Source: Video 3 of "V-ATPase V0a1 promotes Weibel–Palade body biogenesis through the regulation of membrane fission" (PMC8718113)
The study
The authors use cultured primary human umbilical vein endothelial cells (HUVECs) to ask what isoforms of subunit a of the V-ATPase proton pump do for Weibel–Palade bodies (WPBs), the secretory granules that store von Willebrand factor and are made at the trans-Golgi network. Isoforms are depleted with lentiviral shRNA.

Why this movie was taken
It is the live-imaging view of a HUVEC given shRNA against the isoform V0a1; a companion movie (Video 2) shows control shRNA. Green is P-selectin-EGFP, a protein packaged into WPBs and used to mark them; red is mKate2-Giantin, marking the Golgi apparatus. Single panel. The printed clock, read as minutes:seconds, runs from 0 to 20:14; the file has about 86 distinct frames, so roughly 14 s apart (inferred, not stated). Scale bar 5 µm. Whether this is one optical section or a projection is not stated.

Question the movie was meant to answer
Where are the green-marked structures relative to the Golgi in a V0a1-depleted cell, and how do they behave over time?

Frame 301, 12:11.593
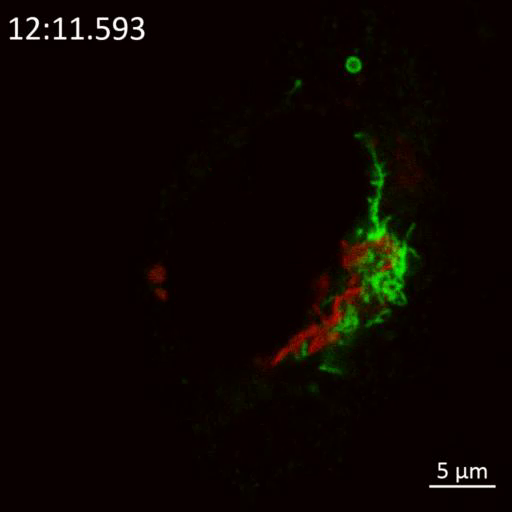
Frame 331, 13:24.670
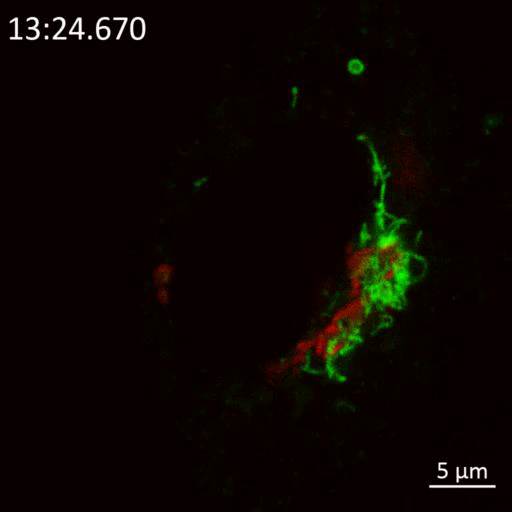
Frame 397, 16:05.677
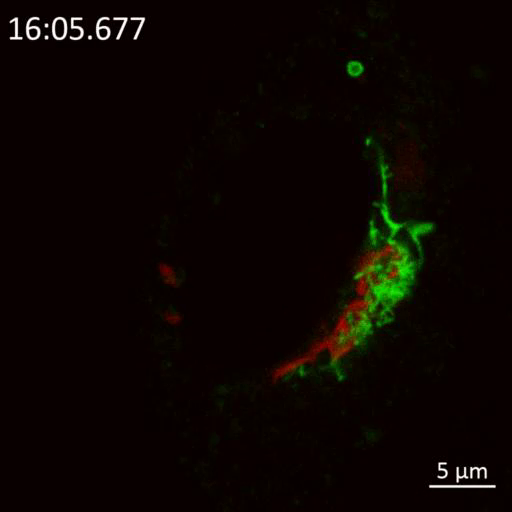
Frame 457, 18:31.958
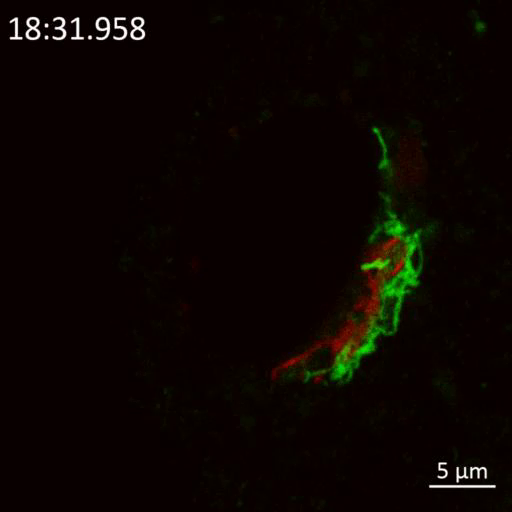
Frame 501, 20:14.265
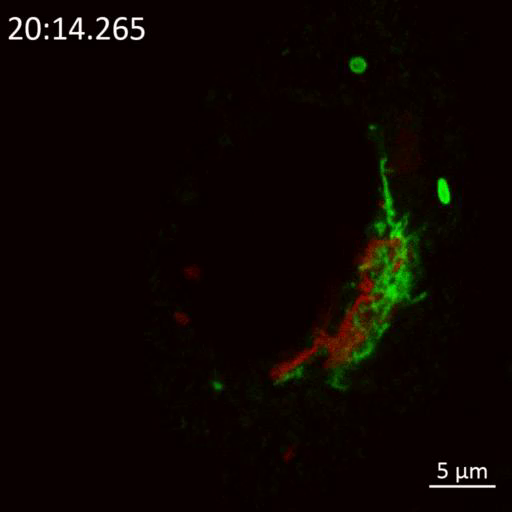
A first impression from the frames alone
A plump, very bright granule-like body stays at the meshwork edge for minutes, then separates almost fully formed. Seen: a thick wedge about 2 µm long, with a thin curved process running back to the meshwork, holds its place from 15:36 to 17:18 and stays faintly visible while the plane blurs. At 18:46 a body of similar size lies at the same edge. By 19:01 it stands about 2.3 µm clear, about 2 by 0.9 µm, with smooth rounded ends, no tail and near-uniform brightness. It then turns but barely travels. Inference: granules may still be built without V0a1 but become wide, and their last membrane link may take minutes to cut. This differs from a complete block. Known: VWF packing shapes WPBs and depends on acidification. The new part would be a slow, visible last step that yields an abnormally wide granule. Saturation may exaggerate the width, and the moment of scission was not resolved.

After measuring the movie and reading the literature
Plump granule beside the Golgi, detachment not shown
In one endothelial cell given shRNA against a proton-pump subunit, one unusually fat, bright, granule-like body lies against the Golgi-side mesh for minutes and a similar body is then seen free, but the movie cannot show that it was built there, attached or cut loose.

Said first: the tests that would prove a slow final cut cannot be run here. There is one V0a1-depleted movie, one free plump body, no resolved scission, no z-stack and no VWF marker. One test came out unhelpful: summed brightness is 1.1- to 2.4-fold higher in the free than in the docked body, so their identity is inferred.

V0a1 is thought to be needed to cut newly forming Weibel-Palade bodies (WPBs) from the trans-Golgi network. The first reader saw a fat granule stay at the edge of the retained mesh and then leave.

What is seen is real. A body about 0.8 by 2 µm lies at the mesh edge in frames 398-430, fades, returns at 464, and in the next image a body of like size stands about 2.3 µm away. It is 0.84-0.90 µm wide and hardly clipped. The control median is 0.45-0.47 µm. All 6 of 6 images of the free body, and 0 of 101 strict control detections, were as wide, large and bright together; but 3 of 101 control detections reached 0.8 µm or more, with a maximum of 0.88 µm. It is at or beyond the control tail, not a separate class.

The history is weaker than described. The body brightens at nearly full length rather than visibly growing, the supposed neck is a loop that predates and outlasts it, and the last step mixes shift, turn, brightness and a nearby focus change. Its steady place and angle for minutes, and a dim link lost only when it is free, still favour some tether. A similar plump body turned on the same mesh earlier and may be the same granule.

Long attachment is not special to depletion. In Video 1, one rod stays in contact with the Golgi in projection for about 12-13 min, and a review gives 2-4 h for normal immature WPBs. Shape change after V-ATPase loss is known. The nearest paper is the source: it reports retained buds, about half the WPBs remaining and rounder shapes, and its Figure 6B and Figure 5 supplement 3E show plump VWF bodies near the TGN in depleted cells, not remarked on in the legends. It does not describe this time course.

My reading: a finished wide granule resting on or loosely tied to the mesh, later free (about 60%); true late scission about 25%; two different granules about 15%. Cause of the width is untested. What is left as new is one live sighting, worth a low score.

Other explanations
1. Late scission of a mesh-attached wide bud, the first reader's view (about 25%). For: minutes-long place and angle, dim linking signal that then vanishes. Against: no resolved neck, independent loop, focus change. Untested.
2. Docked and free bodies are different granules (about 15%). For: angle, place and summed brightness change in one step beside a focus change. Against: matching width, length and area; no other body of that size in the plane.
3. Early and late plump bodies are one pre-existing granule (about 40%, nested within the best explanation). For: similar size, 2 µm and about 1.7 min apart, never clearly seen together. Against: no continuous track; the early one is somewhat wider (0.82-1.04 µm, possibly clipped).
4. Width from saturation or blur: rejected for the free body (sharp, almost unclipped; two tubules measured in the same movie are 0.39 and 0.53 µm).
5. Ordinary control tail: not excluded. Control maximum width 0.84-0.88 µm overlaps it, though a gallery of the widest showed many overlaps and V-shaped pairs.
6. Endosome or lysosome carrying P-selectin, or widening by marker overexpression: open.
7. Granule formed before V0a1 was lost (the paper's account of peripheral rounded WPBs): open, and compatible with a full block. Incomplete knockdown is also open.

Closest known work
Nearest: PMC8718113 (source, opened). Same: retained buds, fewer and rounder WPBs after V0a1 loss, and plump VWF bodies visible near the TGN in Fig 6B and Fig 5 supp 3E. Left as new: only a live view of one wide P-selectin body in contact with the mesh and a like body later free.
PMC8717947 (opened, passages): immature WPBs can keep Golgi connections for 2-4 h, citing others. Same: long attachment. Differs: not V0a1 depletion.
PMC4022834 (opened, passages): WPB length is set at the Golgi before budding; neutralisation by NH4Cl rounds organelles.
PMC8891752 (opened, passages): HPS6 knockdown gives round, fewer WPBs; similar shape changes after ATP6V0D1 knockdown.
PMC9242466 (opened, passages): V-ATPase and V0d1 are needed for acidification and rod shape.
PMC12222149 (opened, passages): review repeats the V0a1 budding failure and finds it hard to reconcile with peripheral V0a1.
PMC4878995 (opened, passages): PI4KII loss gives short WPBs.
PMC8430232 (opened, passages uninformative): ArfGAPs and WPB size.

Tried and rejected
Saturation as cause of width: rejected for the free body. Repeated frames: each image recurs about six times, but the docked body still spans about six distinct images. Threshold link: dim signal, cannot separate a neck from blur. First control comparison (97 measurements): 9% were >=0.7 µm but many were overlaps, so repeated with stricter shape on all frames; that left 3 of 101 >=0.8 µm, and few granules per frame. In-plane drift: about 2 px per step or less, too small for the 29 px jump. Focus change before the jump (correlation 0.845) prevents timing a cut. Brightness conservation between docked and free body: not conserved, 1.1- to 2.4-fold higher when free, so identity is not proven. Simultaneous presence of early and late bodies: uninformative, as mesh signal fills the early site.

